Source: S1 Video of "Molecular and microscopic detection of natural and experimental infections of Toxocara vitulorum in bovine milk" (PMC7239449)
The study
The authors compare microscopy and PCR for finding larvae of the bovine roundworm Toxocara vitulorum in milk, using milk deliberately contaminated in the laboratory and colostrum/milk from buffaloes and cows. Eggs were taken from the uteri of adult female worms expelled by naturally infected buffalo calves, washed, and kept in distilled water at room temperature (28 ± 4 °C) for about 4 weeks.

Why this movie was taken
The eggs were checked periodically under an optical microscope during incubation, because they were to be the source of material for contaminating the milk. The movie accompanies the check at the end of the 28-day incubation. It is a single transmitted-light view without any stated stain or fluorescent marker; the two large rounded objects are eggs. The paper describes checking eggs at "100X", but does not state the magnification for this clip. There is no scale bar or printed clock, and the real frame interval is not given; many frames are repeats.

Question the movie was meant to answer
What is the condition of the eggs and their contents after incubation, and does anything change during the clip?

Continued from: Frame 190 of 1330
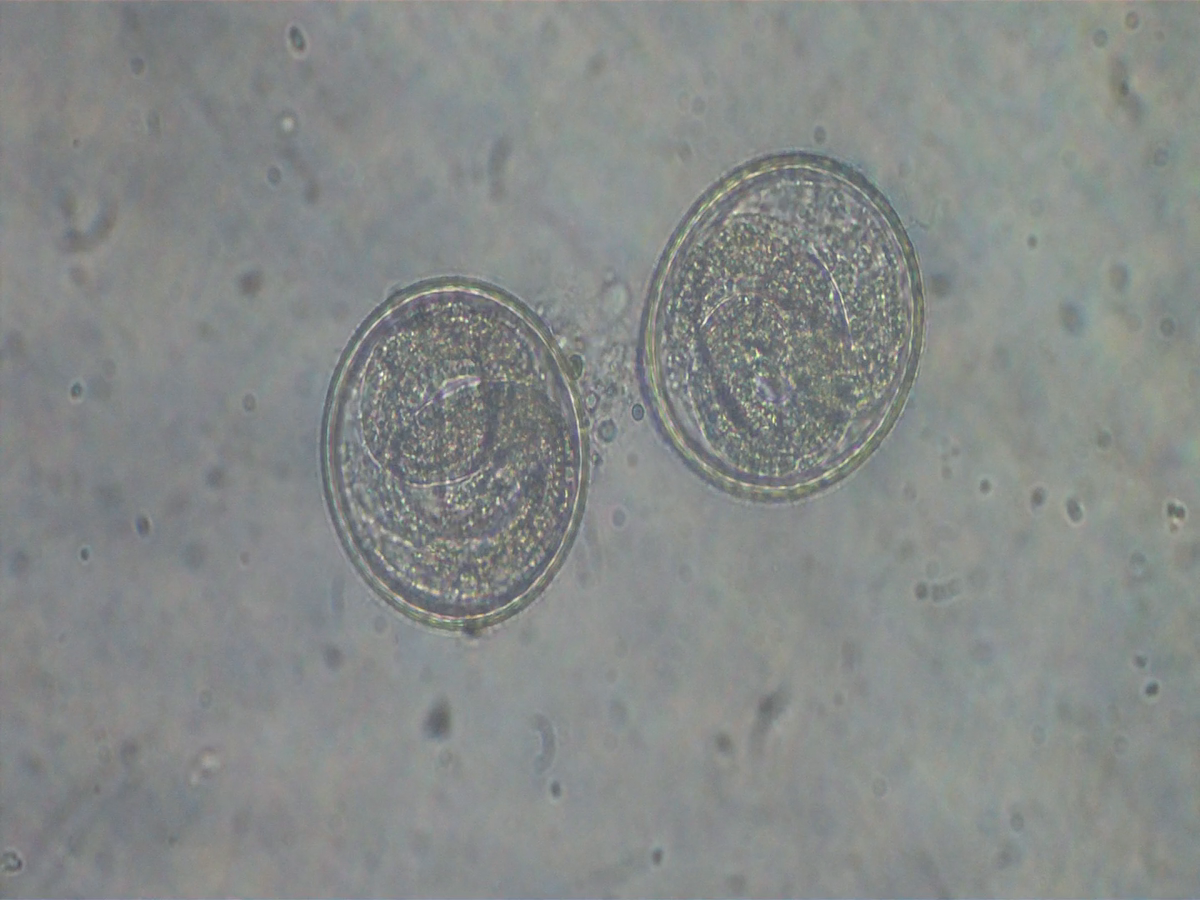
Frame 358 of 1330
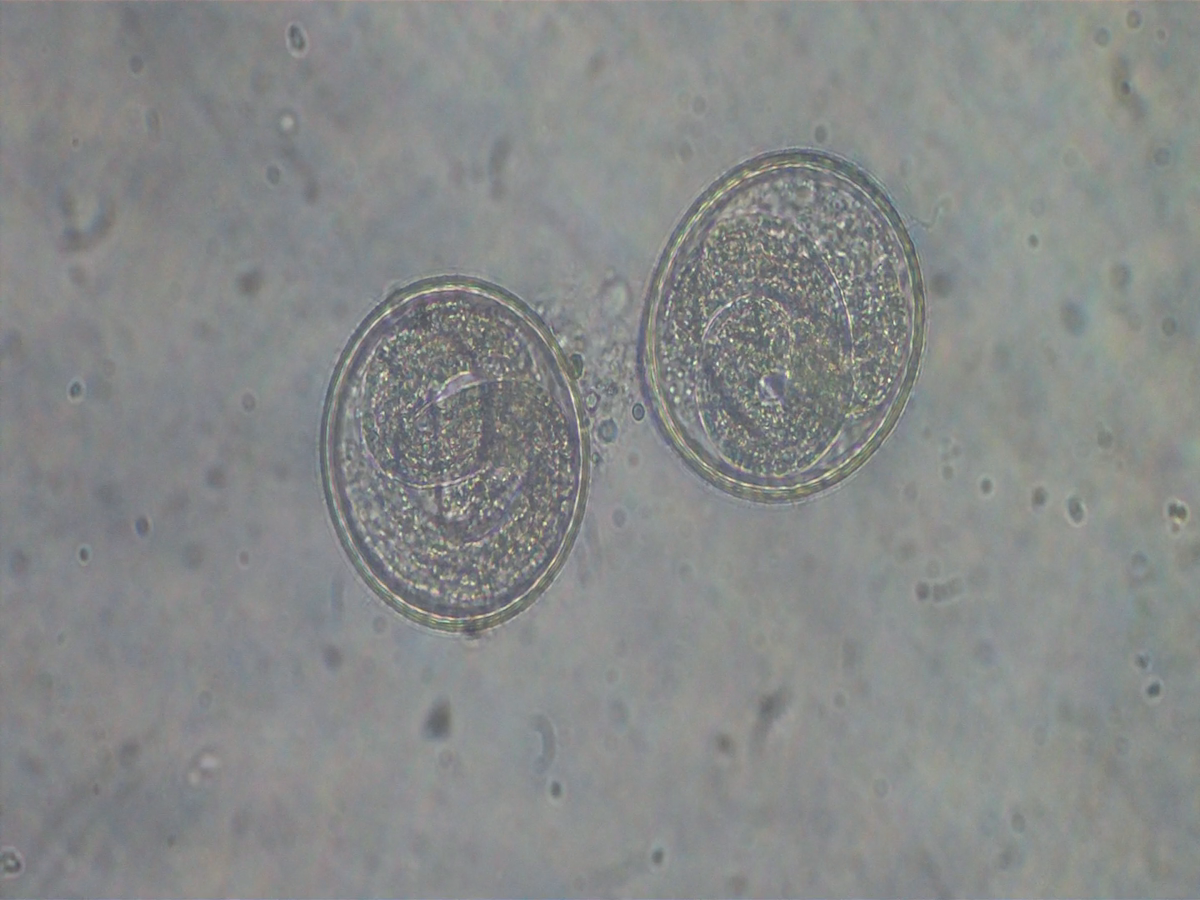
The larva in the egg with the diffuse patch continues to work its coils round inside its shell, and its neighbour makes smaller shifts. Once the focus settles, the gap-egg granules travel along the loops by about 1% of the egg's length in most places and up to about 2.5% on the flank facing the neighbour. The sense is still mainly anticlockwise. The inner arc and the long flank margin become easier to follow, and together they outline a rounded coil lying over or against an outer loop. The patch holds until late, then tightens into a compact bright gap, while small vesicles beside the coil stand out. In the neighbouring egg, the lobe and its arched margin keep their places, and the loops around them shift by about 0.4% of the egg's length in a mid-interval bout.

Slow muscular rolling would bring such edges into view. Focus is unlikely to explain it, because the shells and outside vesicles stay nearly constant through most of the interval. The continuous contours further support embryonation. The retained granules suggest that the reserves are not obviously exhausted, and both shells remain unhatched.

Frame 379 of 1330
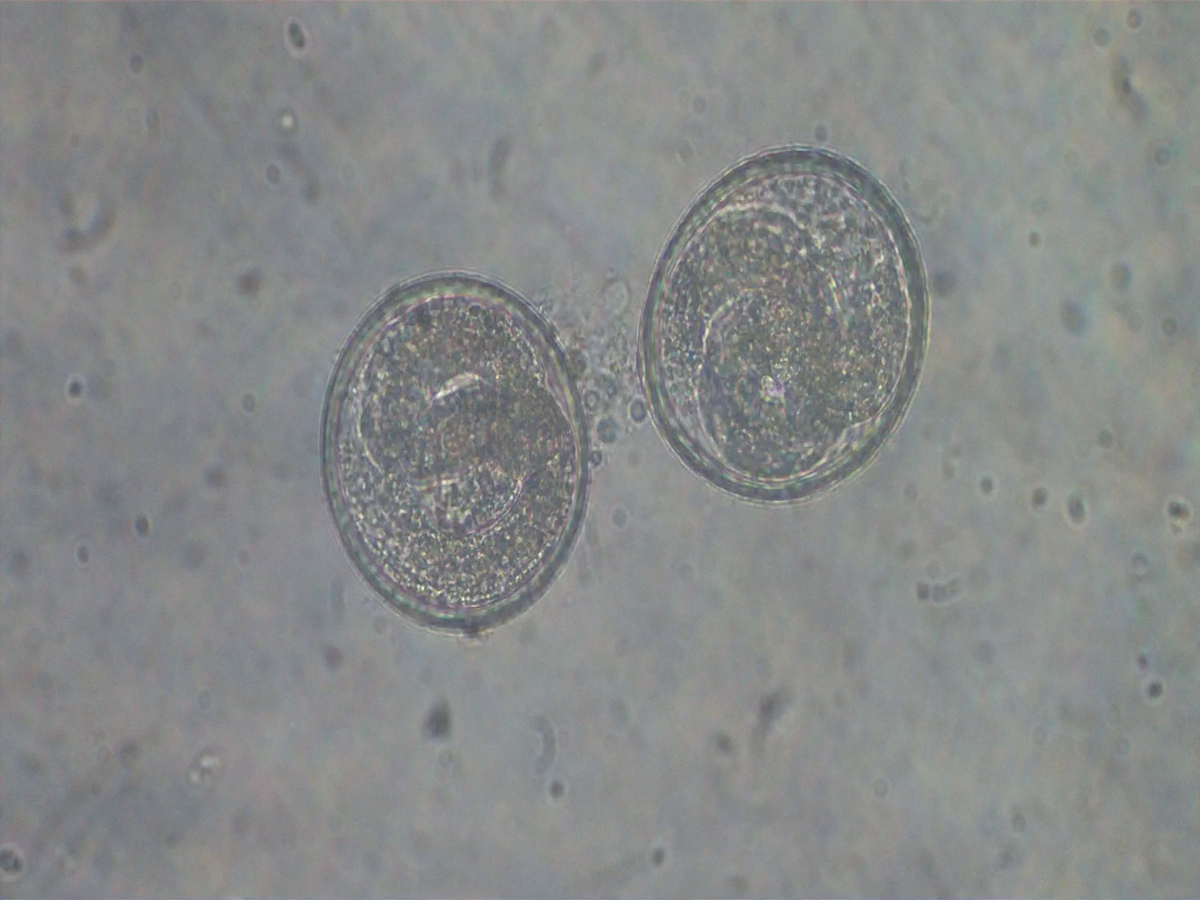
The larva in the gap egg makes only a slight shift before the view changes depth, and its neighbour lies still. For most of the interval the arched margin in one egg and the bright gap in the other hold their places, with the gap-egg granules creeping by about 0.3% of the egg's length. Then, within a few frames, both shells turn darker and broader-edged and the vesicles between the eggs soften, so the focus has moved to another depth and no larval movement can be read.

That new level shows how the worms are stacked. In one egg the long arch shrinks to a short bright crescent, probably a fluid-filled pocket between overlapping loops, with a second curved edge below it. In the other, a bright margin now follows the body beneath the upper pole, and clear space separates the coil from the shell near the lower pole. Different contours at different depths fit a body folded in three dimensions.

The bright gap blurs again with this refocus, so its sharpness alone should not be read as movement.

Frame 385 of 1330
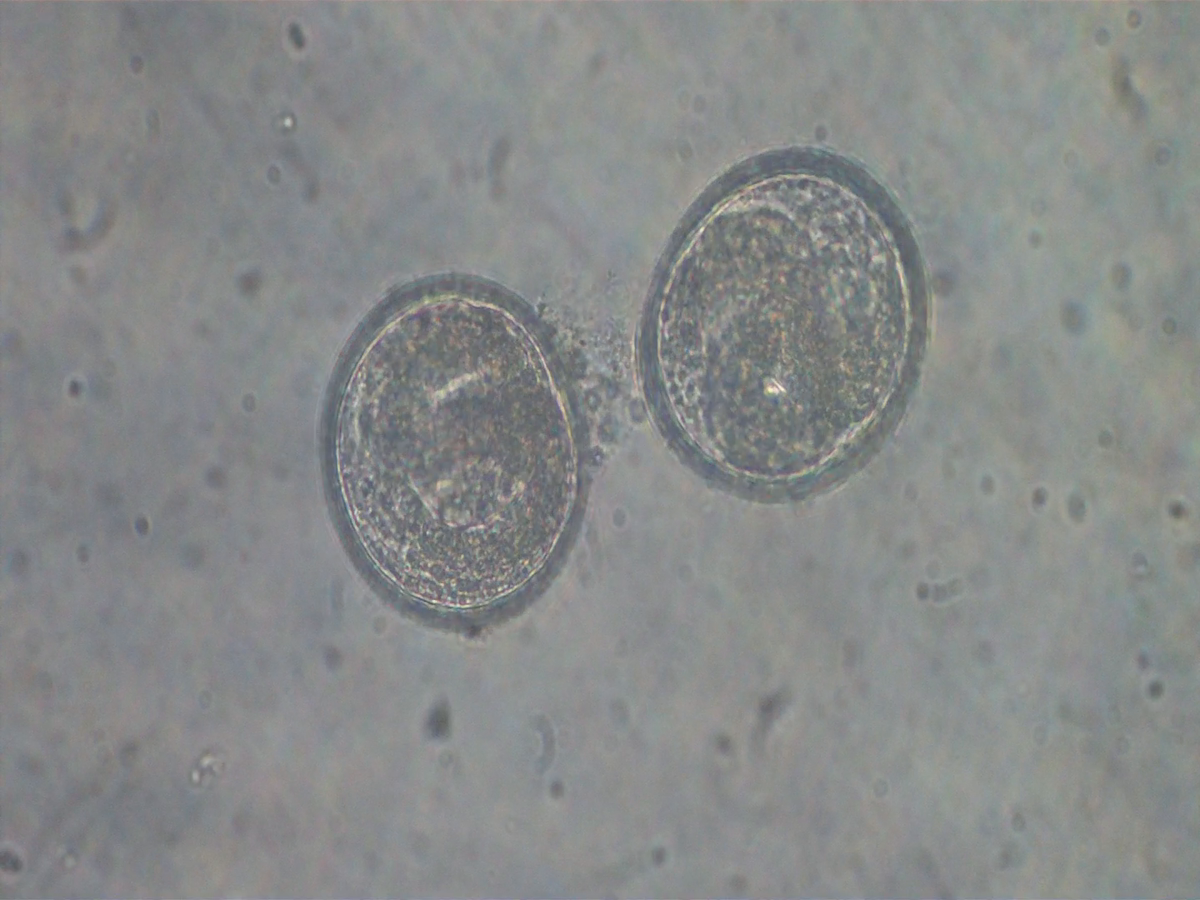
No movement of either larva's own can be read here, because the focus is still passing to another level of their coils. Both shells broaden into dark bands with a bright inner edge, and the vesicles between the eggs change at the same moment.

In one egg, the crescent straightens into an oblique bar and a rounded contour emerges below it, probably a tight bend or body end tucked inside an outer loop. In the other, the inner arc fades, the bright gap tightens, and a cluster of vesicles stands out between body and shell. The perivitelline space therefore seems to extend around the coil at this depth, still holding vesicles that may be leftover yolk or lipid.

Refocusing straightens clefts and fades margins in both eggs together, and it changes the shells as much as the bodies. The slow travel of granules in the gap egg up to frame 358 was different, since it left the shells and outside vesicles as they were. Both shells remain closed.

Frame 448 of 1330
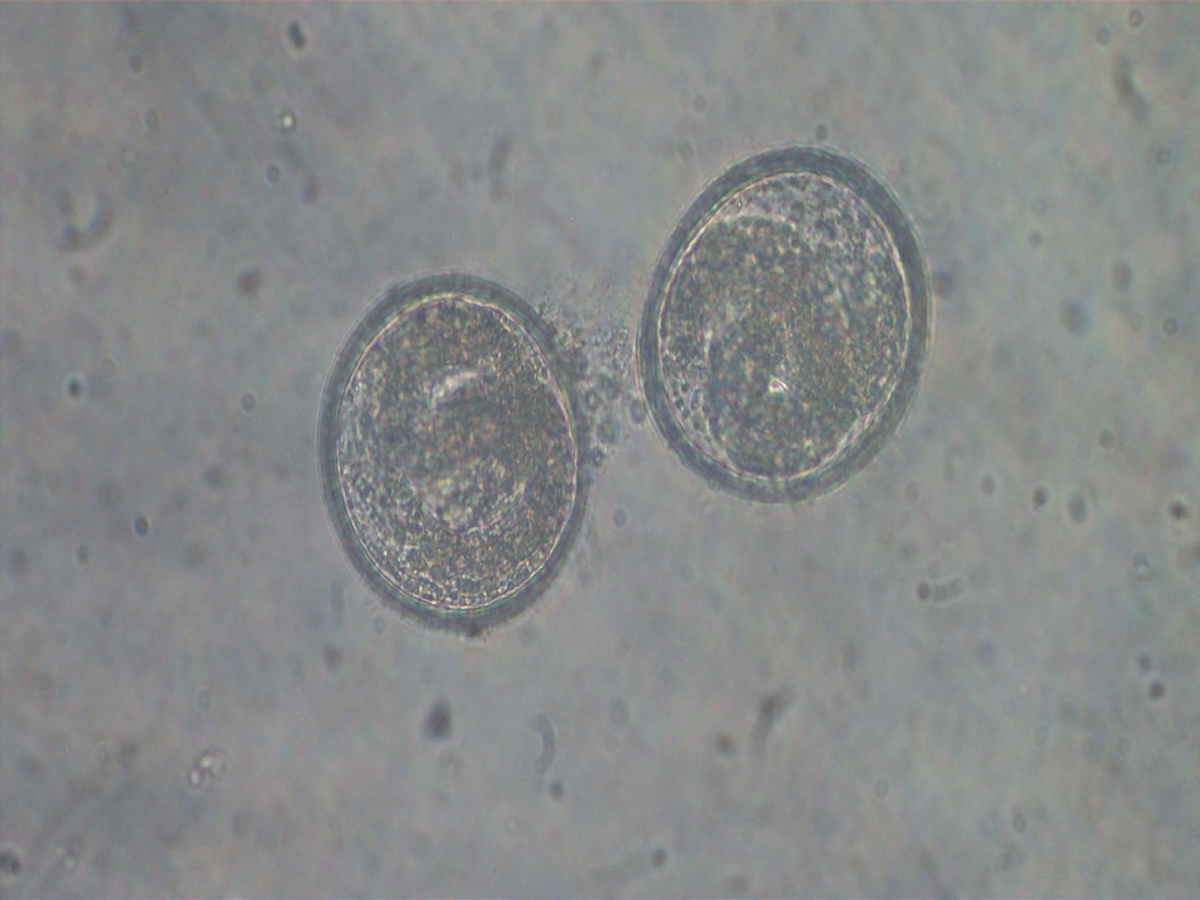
The larva in the gap egg turns its whole coil inside a stationary shell, in the clearest bout of movement so far. Soon after the focus settles, granules all round the egg travel in the same sense, anticlockwise in this view. The body turns by about 3 degrees, and the outer loops slide by 2–3% of the egg's length. The body's margin beside the vesicle pocket emerges as a curved edge, and the arch beneath the upper pole becomes clearer, while the small vesicles along that flank are carried along. The gap, near the middle of the coil, moves little because the loops circulate around it. In the other egg the granules stay almost in place, and only the oblique cleft bows and softens slightly.

Both inner shell linings become a little more beaded, so focus shifts slightly too, but a focus change could not drive one egg's contents round and leave its neighbour's still. A worm too long for its shell probably moves this way, since body-wall muscle can slide it through its own coil but not straighten it. The gap-egg larva is alive; its neighbour's state is open.

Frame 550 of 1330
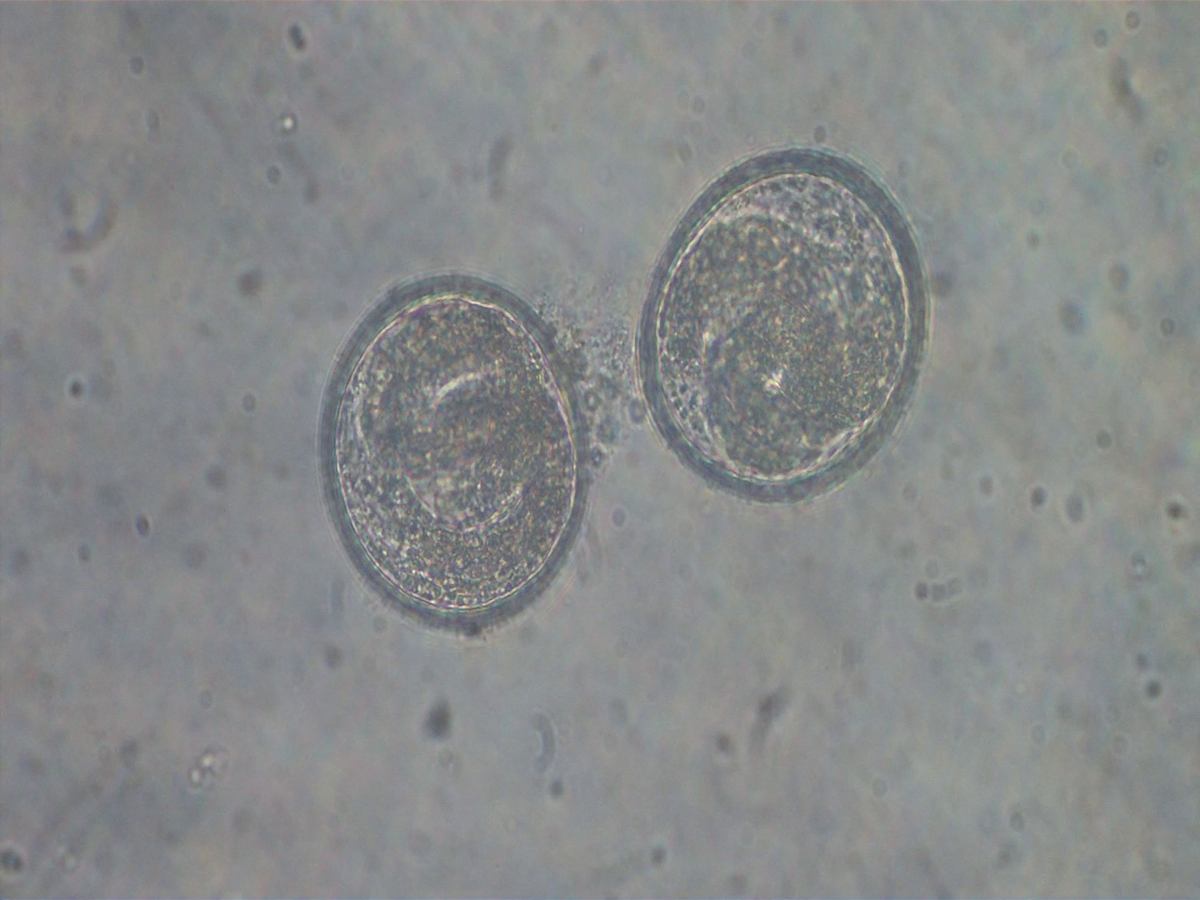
The larva in the egg with the oblique cleft now shows its first clear movement, so both larvae are probably alive. In a short bout around mid-interval its outer loops slide clockwise in this view, by about 1% of the egg's length, while its shell and the outside vesicles stay fixed. The cleft lengthens into a thin arch, and a curved body margin emerges along the opposite flank, with a paler pocket between it and the shell. A loop rolling or drawing back from the shell, with perivitelline fluid filling the space, would fit.

The other larva, so active up to frame 448, has nearly stopped and even slides back a little, by less than 1% of the egg's length. Its bright gap spreads into a diffuse star, and the curved edge beside the vesicle pocket stays clear. One worm moves as the other rests, which neither a shared jolt nor focus drift would produce; separate body-wall muscles would. The inner linings become slightly smoother, so focus may add to the change in how crisp the margins look. No head or tail can be identified in either egg.

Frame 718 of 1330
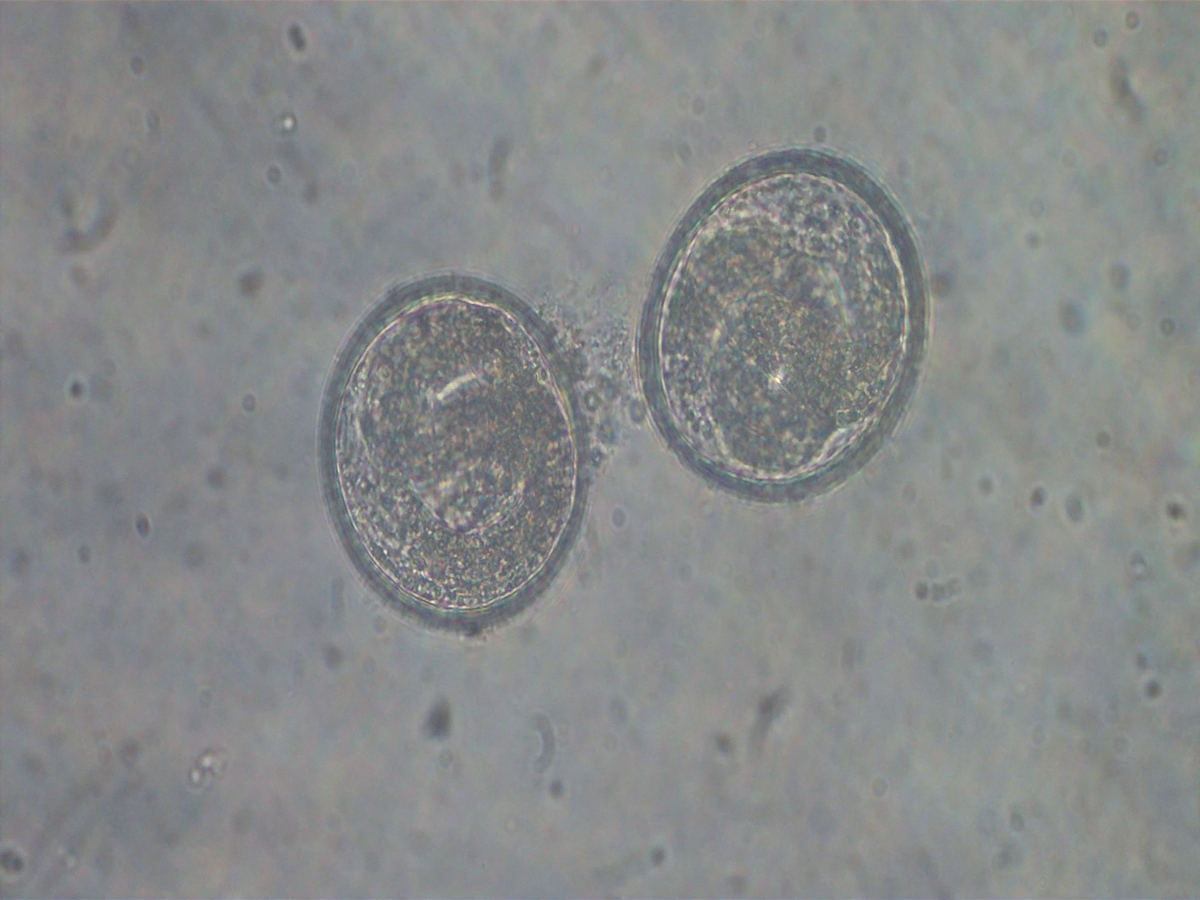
The larva in the egg with the star-shaped gap pauses at first, then resumes sliding its coils anticlockwise, the sense it used before. Its outer loops travel by about 3–4% of the egg's length along both flanks, while the inner coil turns less. The vesicle pocket along the flank facing the other egg gradually narrows and loses its curved body margin, the bright margin beneath the upper pole breaks up, and vesicles there become more prominent. A long, straight cleft then emerges along the opposite flank, and a rounded arc forms around the gap, which moves only slightly. A loop pressing into one side and withdrawing from another would displace perivitelline fluid and vesicles in this way.

In the neighbouring egg, the thin arch shortens into a thicker bar and the lower rounded contour returns as its loops rock back by about 0.5% of the egg's length, partly undoing the clockwise bout before frame 550. The two worms again differ in timing and extent, although they happen to turn the same way here. The shells and outside vesicles stay nearly unchanged, so focus adds little.

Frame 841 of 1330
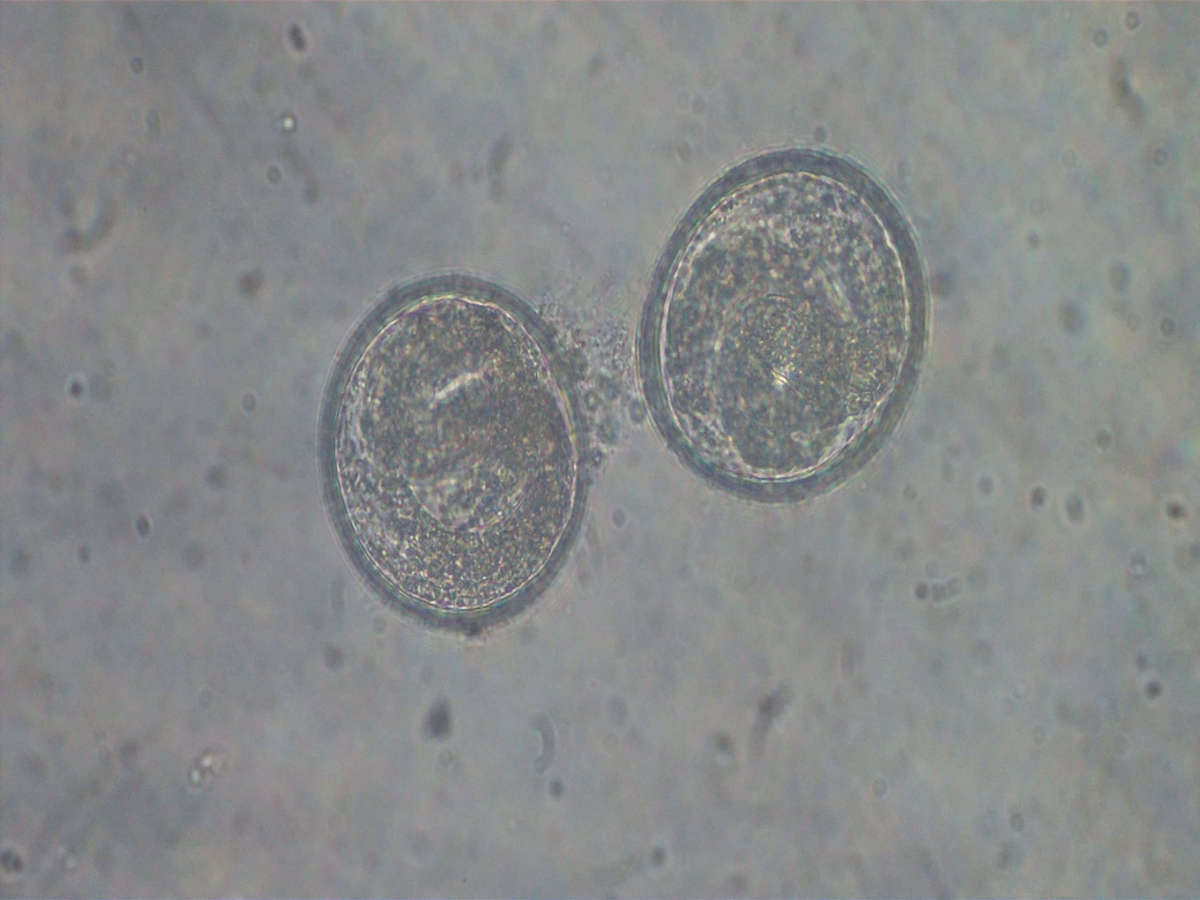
The larva in the egg with the star-shaped gap circulates through its whole coil, one of its largest movements, while keeping the same overall folding. Granules on every side travel anticlockwise in this view, by about 2–4% of the egg's length, and the outer loops travel further than the centre. Because the body slides along its own curve, the main folds can look unmoved: the gap and the cleft along the far flank nearly keep their places while different stretches of body pass them. The arc around the gap becomes more complete, as if a rounded loop or body end lay over an outer coil. Late in the interval, the body margin beneath the upper pole fades and the large vesicles there lose their crisp outlines.

The neighbouring larva is nearly still until late, then makes a small shift; its bar and the rounded contour below it change little. Both shells and the vesicles outside hold steady, so the circulation belongs to the worm. Slow, repeated sliding of this kind suggests a live larva that is active for long stretches and not fully quiescent.

